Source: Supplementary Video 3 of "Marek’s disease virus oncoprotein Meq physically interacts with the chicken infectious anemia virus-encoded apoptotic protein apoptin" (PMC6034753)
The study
The authors examine two chicken virus proteins, Meq (the Marek's disease virus oncoprotein) and apoptin (VP3 of chicken anemia virus, known to induce apoptosis in transformed cells), and whether they affect each other.

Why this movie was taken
It is one of six live recordings of DF-1 cells, an immortalised chicken embryo fibroblast line. Here the cells were probably co-transfected with Meq and apoptin plasmids; the others show each plasmid alone and controls. Cells are seen in phase contrast (grey); green objects report the caspase 3/7 apoptosis reagent. IncuCyte ZOOM, 10x objective, one image every 2 h for 92 h, with a printed clock. Single field, 1.70 x 1.27 mm; scale bar 300 µm. The paper does not comment on the diffuse green at the left edge.

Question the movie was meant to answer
How do caspase 3/7 signal and the cell population change over time in this condition, for comparison with the others?

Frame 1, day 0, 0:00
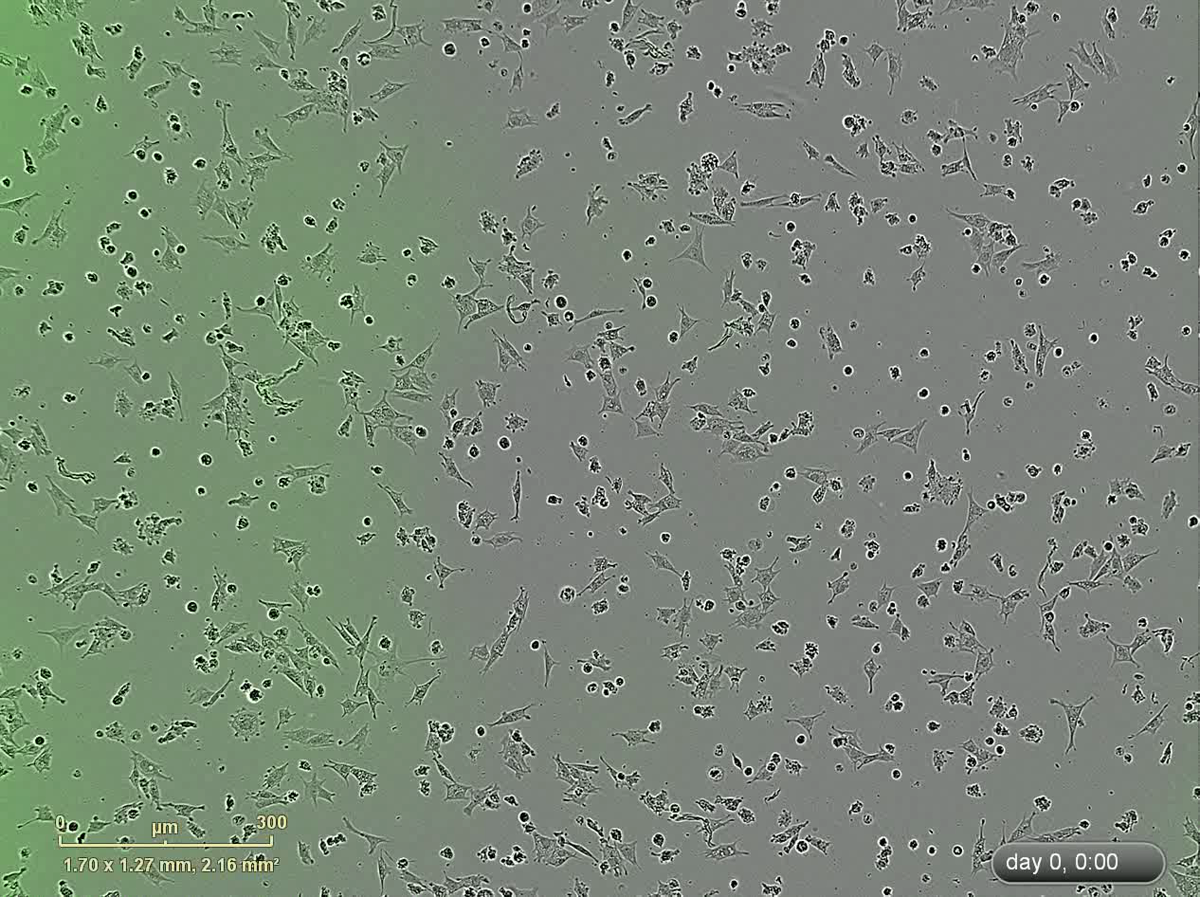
DF-1 cells are immortalised chicken fibroblasts that normally spread on the substrate, crawl and divide until they form a sheet. Here they have probably been given plasmids for two viral proteins. Apoptin is known from other work to trigger mitochondrial, caspase-3-dependent apoptosis in transformed cells [PMC7330108], whereas Meq is a bZIP transcription factor that binds p53 and blocks p53-driven apoptosis in chicken fibroblasts [PMC2999606]. The experiment asks whether death or growth wins when both are present. Reagents of this type usually carry a DNA dye masked by a DEVD peptide; active caspase-3 or -7 cuts the peptide, and the dye then lights the nucleus, so each discrete bright object should mark a cell executing apoptosis.

At time zero the population is sparse and stressed. Many cells are anchored as spindles or stars with thin processes, but about 60% of the substrate is open, against roughly 45% in the wells that probably received no plasmid or no transfection. Many others are round and refractile, or shrunken into knobbly clusters. Damage from transfection would explain the difference, though uneven seeding could too.

I see no convincing nucleus-sized caspase signal, but none of the companion wells shows one convincingly at this time either, so the reporter may not yet be able to answer. The diffuse glow along one side covers cells and bare substrate alike, so it is probably background.

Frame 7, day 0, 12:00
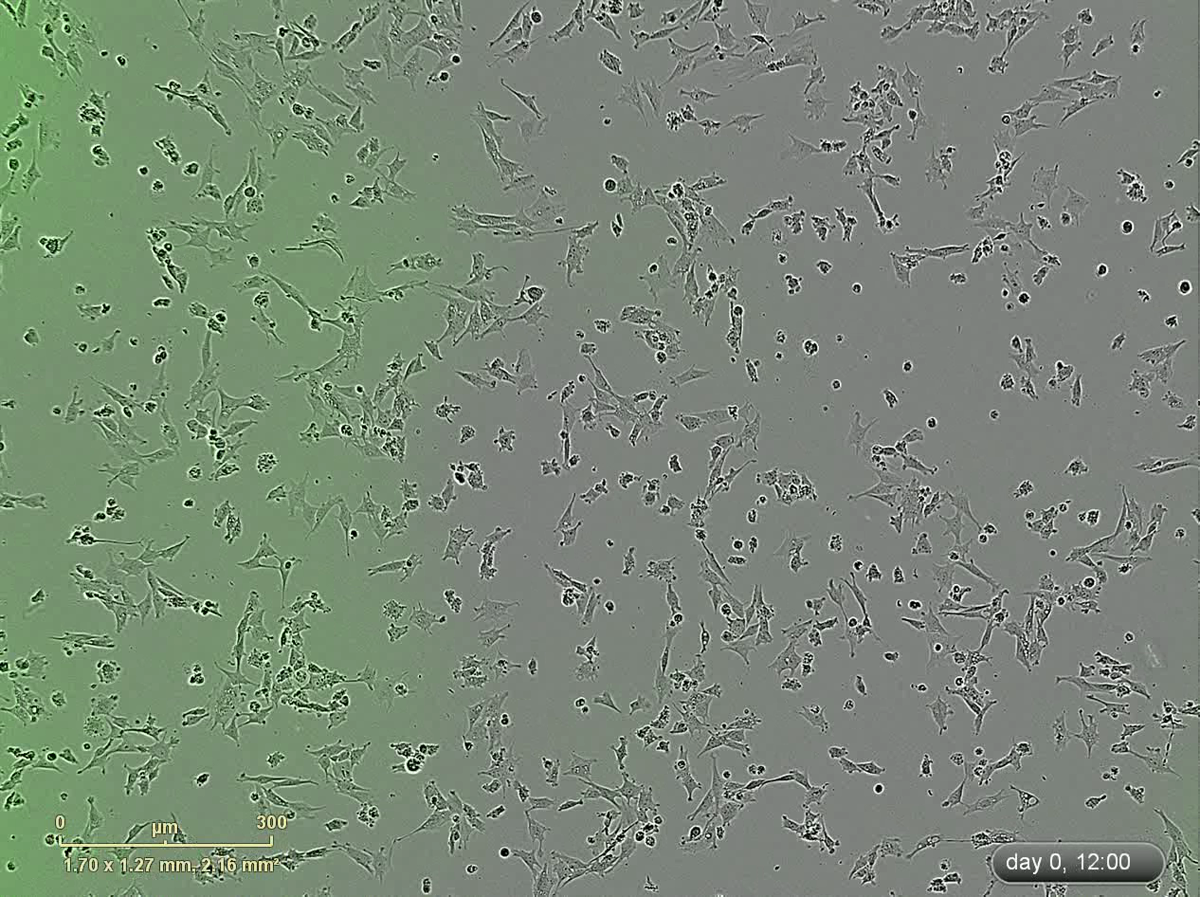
The DF-1 cells spend these twelve hours recovering and reorganising. Fewer single round cells lie between the groups, and more cells are flattened spindles or stars, many of them linked in loose chains and patches. The arrangement changes at every two-hour step, so the cells are actively crawling, which takes working actin and fresh adhesions. Some round cells probably attached and spread, while others may have floated away or joined clusters; the sampling is too coarse to follow each one. Cover even dips slightly before it begins to recover around 10:00, so any net growth is modest.

No convincing nucleus-sized caspase 3/7 signal has appeared, yet this does not show that caspases are idle. The companion wells are just as dark throughout these hours, whatever plasmid they hold, so the reporter may not be present or working yet. If apoptin is being made, its effect cannot be read from this signal so far. The side glow keeps a steady strength while cells move through it, which strengthens the case for background.

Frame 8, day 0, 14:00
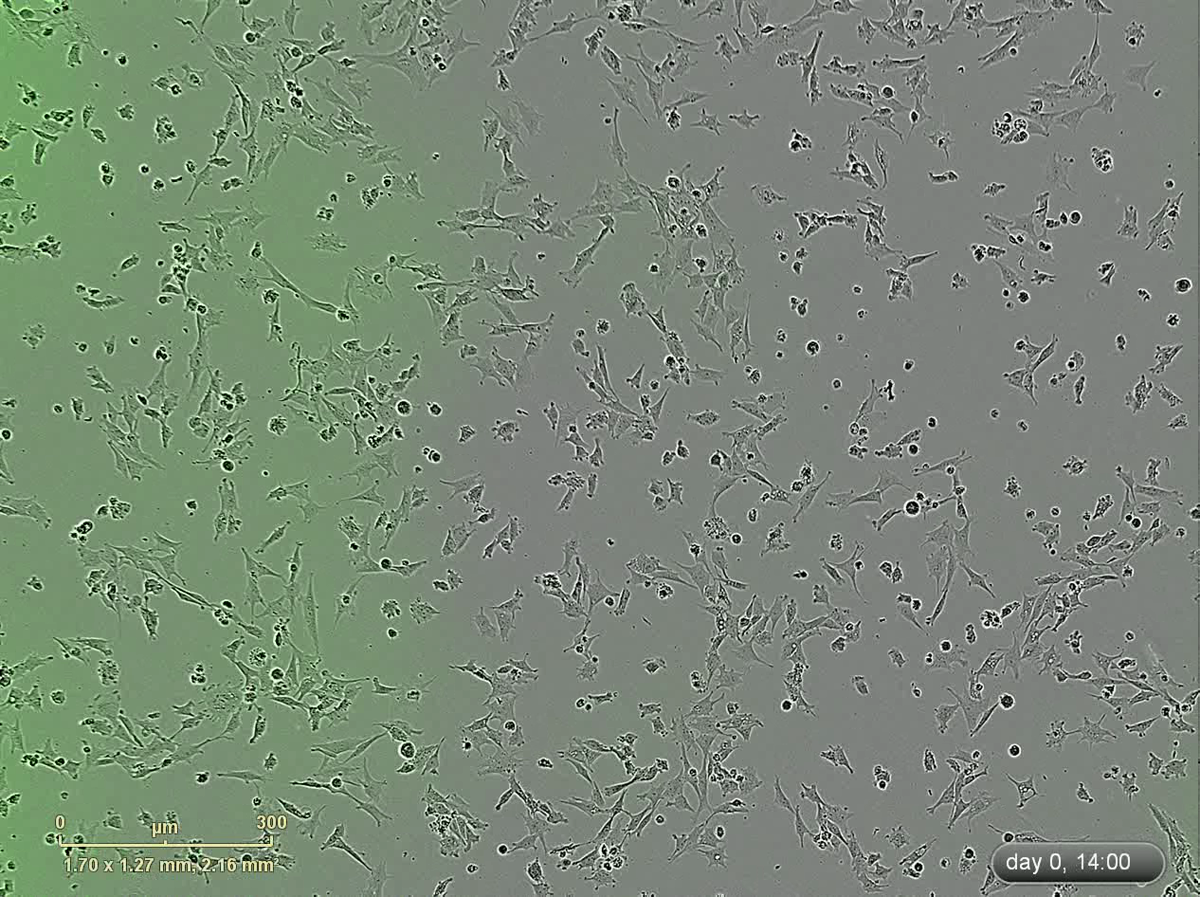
The DF-1 population keeps crawling and spreading. Within two hours many spread cells have shifted or reshaped while staying in their loose groups. The long spindles joined end to end, for example, still bridge the same gap, but their neighbours have rearranged. That fits fibroblasts extending protrusions and turning over adhesions while remaining in contact. Some compact, knobbly cells seem to have flattened into spiky-edged ones, so attachment is probably still improving, although other clusters remain unspread.

A few large, smooth, refractile round cells now stand out in or beside the spread groups. Some may be rounding up for mitosis, which in cultured fibroblasts usually lasts less than one imaging interval; detachment or early death would look similar, and I cannot see a metaphase plate or a clear daughter pair. None carries a convincing caspase 3/7 signal, but the companion wells are also still dark, so the reporter cannot yet exclude early apoptosis in these cells. Their shape alone should not be counted as death.

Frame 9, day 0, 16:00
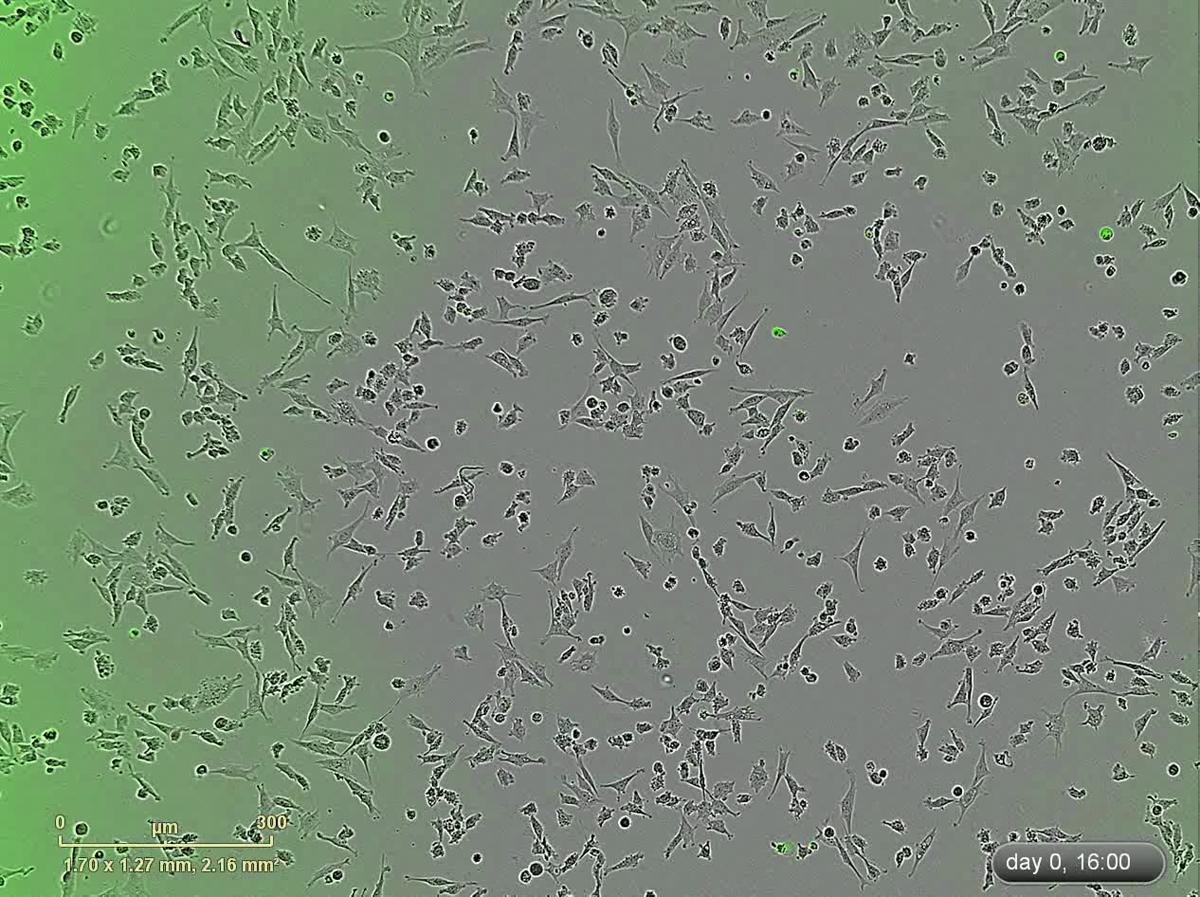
The caspase 3/7 reporter now shows its first DF-1 cells executing apoptosis: about seven discrete signals, absent two hours ago, are scattered across the field. In the clearest examples the reporter sits in a small, rounded or shrunken cell standing apart from the spread groups, as expected once caspases dismantle the cytoskeleton and adhesions. Positives are only a few among hundreds of cells, and most round cells remain negative, so rounding is still a poor proxy for death.

This moment probably marks when the reporter starts to work, not when apoptosis begins. The first scattered signals appear in this same image in the other plasmid wells and in both reagent controls, and the edge glow brightens abruptly by about 40% here and in each of them, but not in the untreated well. Addition of the reagent between these two images would explain all of it. The onset therefore says nothing about apoptin reaching an effective level.

Many spread cells also look shorter and more compact than two hours ago. The untreated well shows the same change even more strongly, so handling or cooling of the plate is the likeliest cause.

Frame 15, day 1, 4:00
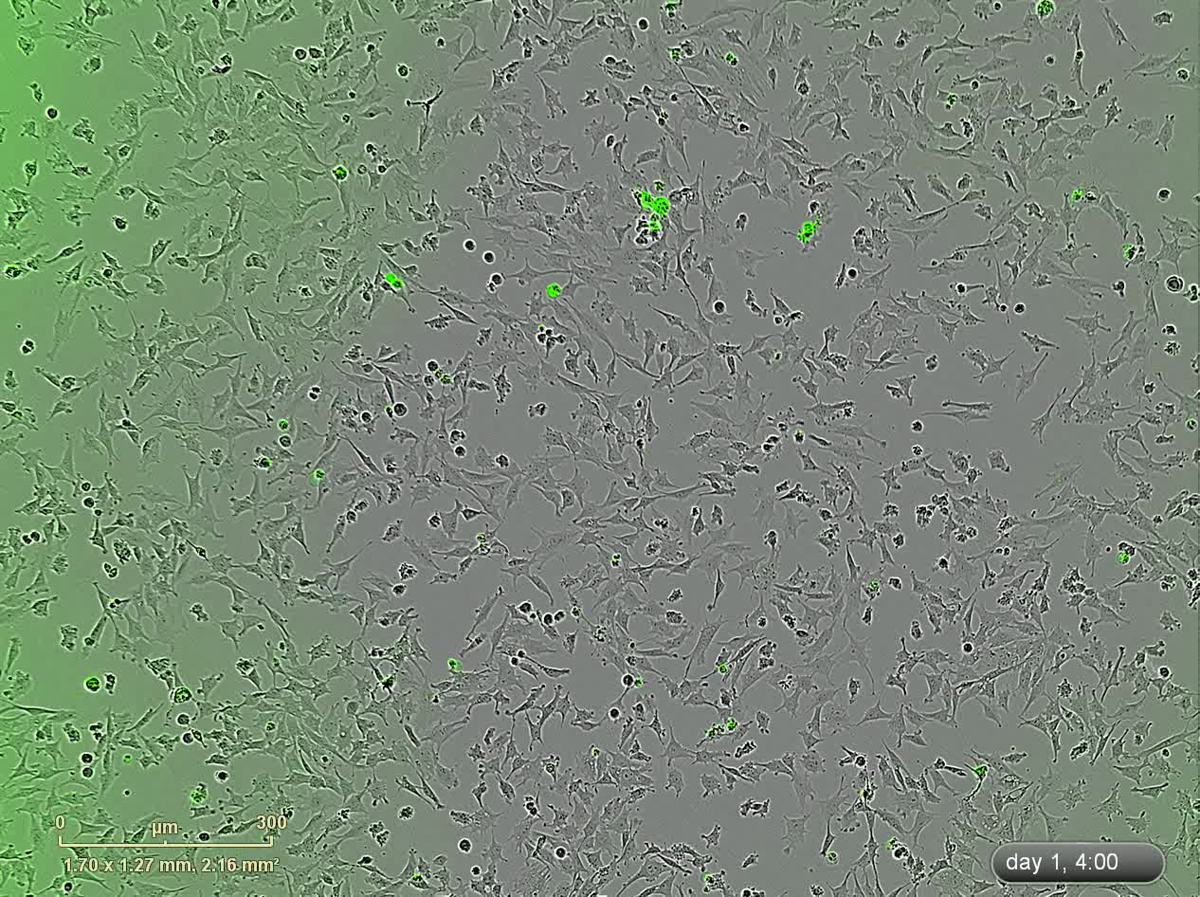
The DF-1 population now expands and dies at the same time, with growth clearly ahead. Over twelve hours spread, interlinked cells cut the open substrate from more than half of the field to about a quarter. Many knobbly cells have probably flattened, but the much denser cover suggests that division also contributes, so the earlier stress was largely reversible.

Caspase 3/7-positive cells rise unevenly from a handful to nearly forty, most clearly in the second half of the interval. They remain a small minority, scattered among healthy-looking neighbours, which points to cells crossing the death threshold independently. Some signals persist for several hours while others appear or vanish between images, probably as dying cells lose dye or detach, so the count is not cumulative. A bright group of rounded, lobed bodies that forms late near the upper centre looks like apoptotic fragmentation, perhaps of several cells.

The well that probably received transfection reagent without these plasmids carries a similar number of positives at this hour. Transfection stress therefore suffices to explain the early deaths, and no apoptin effect needs to be assumed.

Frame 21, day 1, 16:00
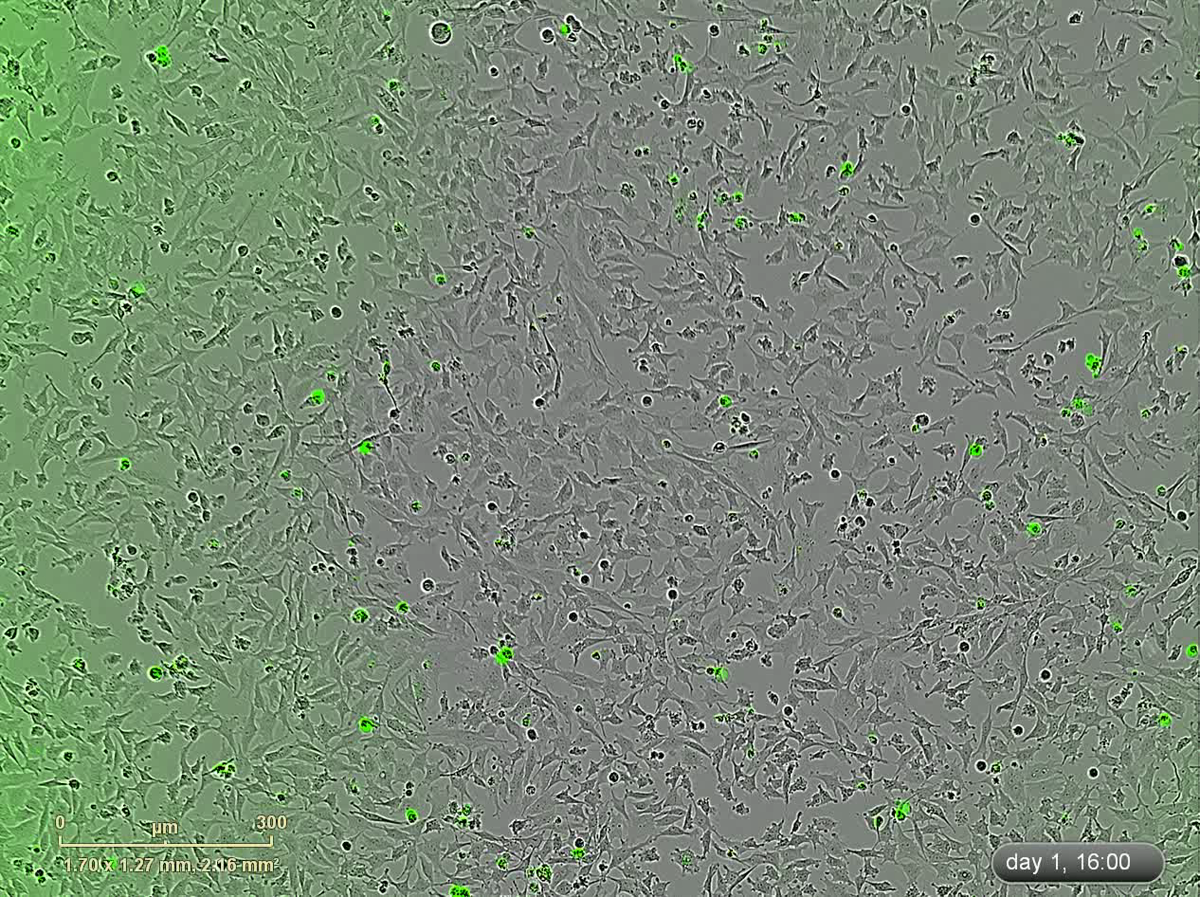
Proliferation still outpaces apoptosis in the DF-1 population. Spread cells progressively fill most of the remaining gaps, and in the centre they pack into partly aligned streams, as fibroblasts do when contact limits where they can crawl. Since little unspread reserve was left to flatten, division probably accounts for much of this gain. Round, refractile, caspase-negative cells keep appearing, some in close pairs that could be new daughters.

Caspase 3/7-positive cells also become more numerous, with many small signals, but they remain a scattered minority, and the larger population itself supplies some of the increase. The bright group near the upper centre breaks into smaller, dimmer bodies within about six hours, supporting apoptotic fragmentation. A round positive cell that appears nearby stays bright for about four hours, then fades, so each count samples recent deaths only.

Continued new deaths suggest cells reach the threshold asynchronously, perhaps through uneven apoptin levels. Survivors may be untransfected or Meq-protected; this movie cannot tell which.

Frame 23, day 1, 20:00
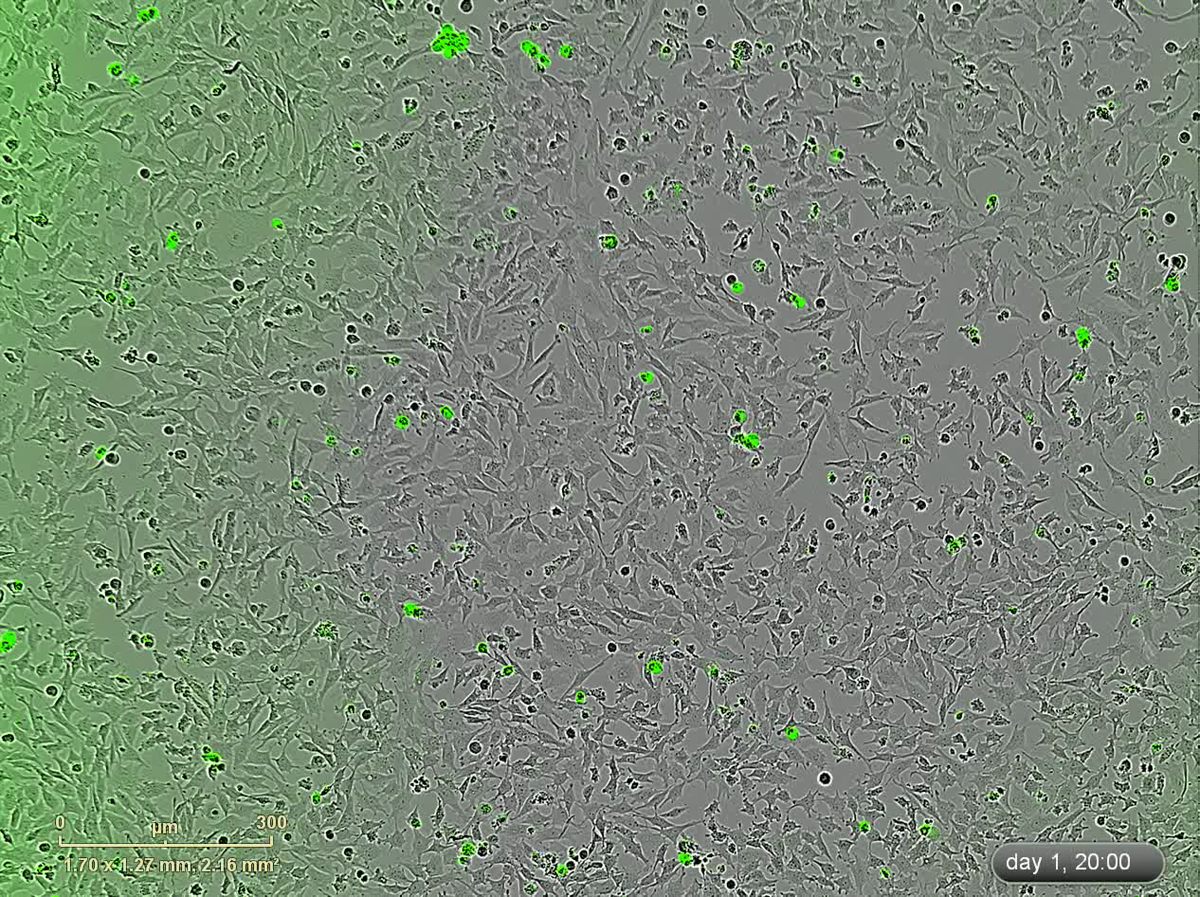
The DF-1 population turns over its dying cells while still expanding slowly. Caspase 3/7-positive cells remain a scattered minority of only slightly larger number, but many are new: they light up at fresh sites while earlier ones dim or disappear. In a gap on the sparser side, a rounded positive pair appears by 18:00, and by 20:00 only dim, fragmented bodies lie nearby, probably its remains. A nearby lobed cluster stays bright throughout, so either clearance varies or several cells die in sequence.

Near the top edge, a large round cell about 30 µm across, with at most a sliver of reporter at its rim, is present at 16:00. It gives way to a small, dark, knobbly body by 18:00, then to a brightly positive lobed cluster at 20:00. If these are the same material, rounding and contraction came hours before full caspase signal, but drifting debris could also gather there.

Spread neighbours keep crawling, and caspase-negative round pairs suggest continuing division. The remaining bare substrate shrinks by about a quarter in four hours, so growth still exceeds visible loss, though less dramatically than before.

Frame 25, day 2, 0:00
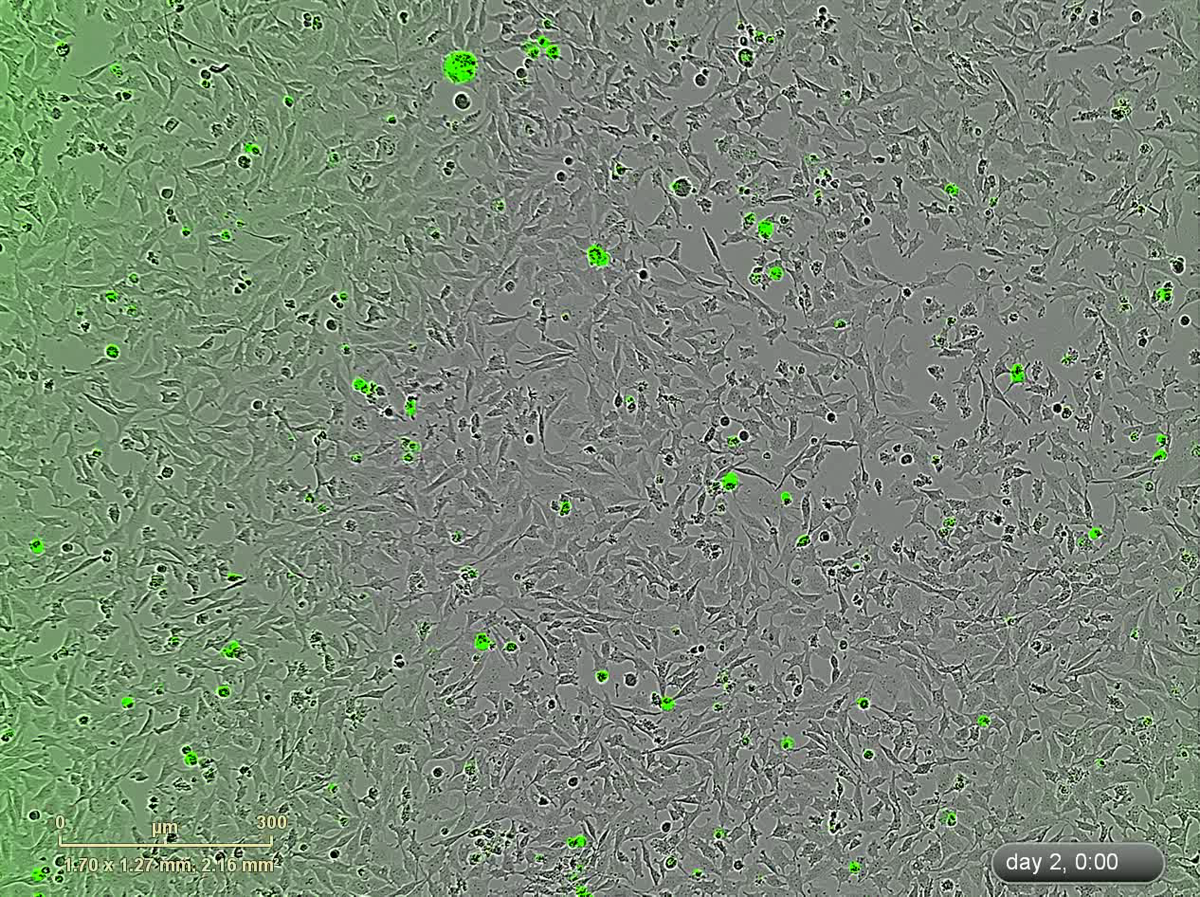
The DF-1 sheet keeps closing its gaps, while apoptotic cells move to later stages at different rates. The lobed caspase 3/7-positive cluster near the top becomes, within two hours, a larger, speckled, rounded body about 50 µm across, and holds that form. Its coherence favours one dying mass over passing debris, although it could be several cells. Ballooning with secondary necrosis is plausible, because culture lacks professional phagocytes, but clumping apoptotic bodies could look similar.

A round cell in the upper centre, only partly positive at first, becomes lobed and then brighter and larger over four hours, consistent with blebbing as cleaved dye accumulates. In contrast, two small signals below it dim or vanish within about two hours, so both fast and slow deaths enter each count.

Positives remain a scattered minority without a clear rise. Spread cells keep crawling and rearranging, and although bare gaps persist toward the right, the open substrate falls from about 5% to 3% of the field. Growth therefore still exceeds visible death.

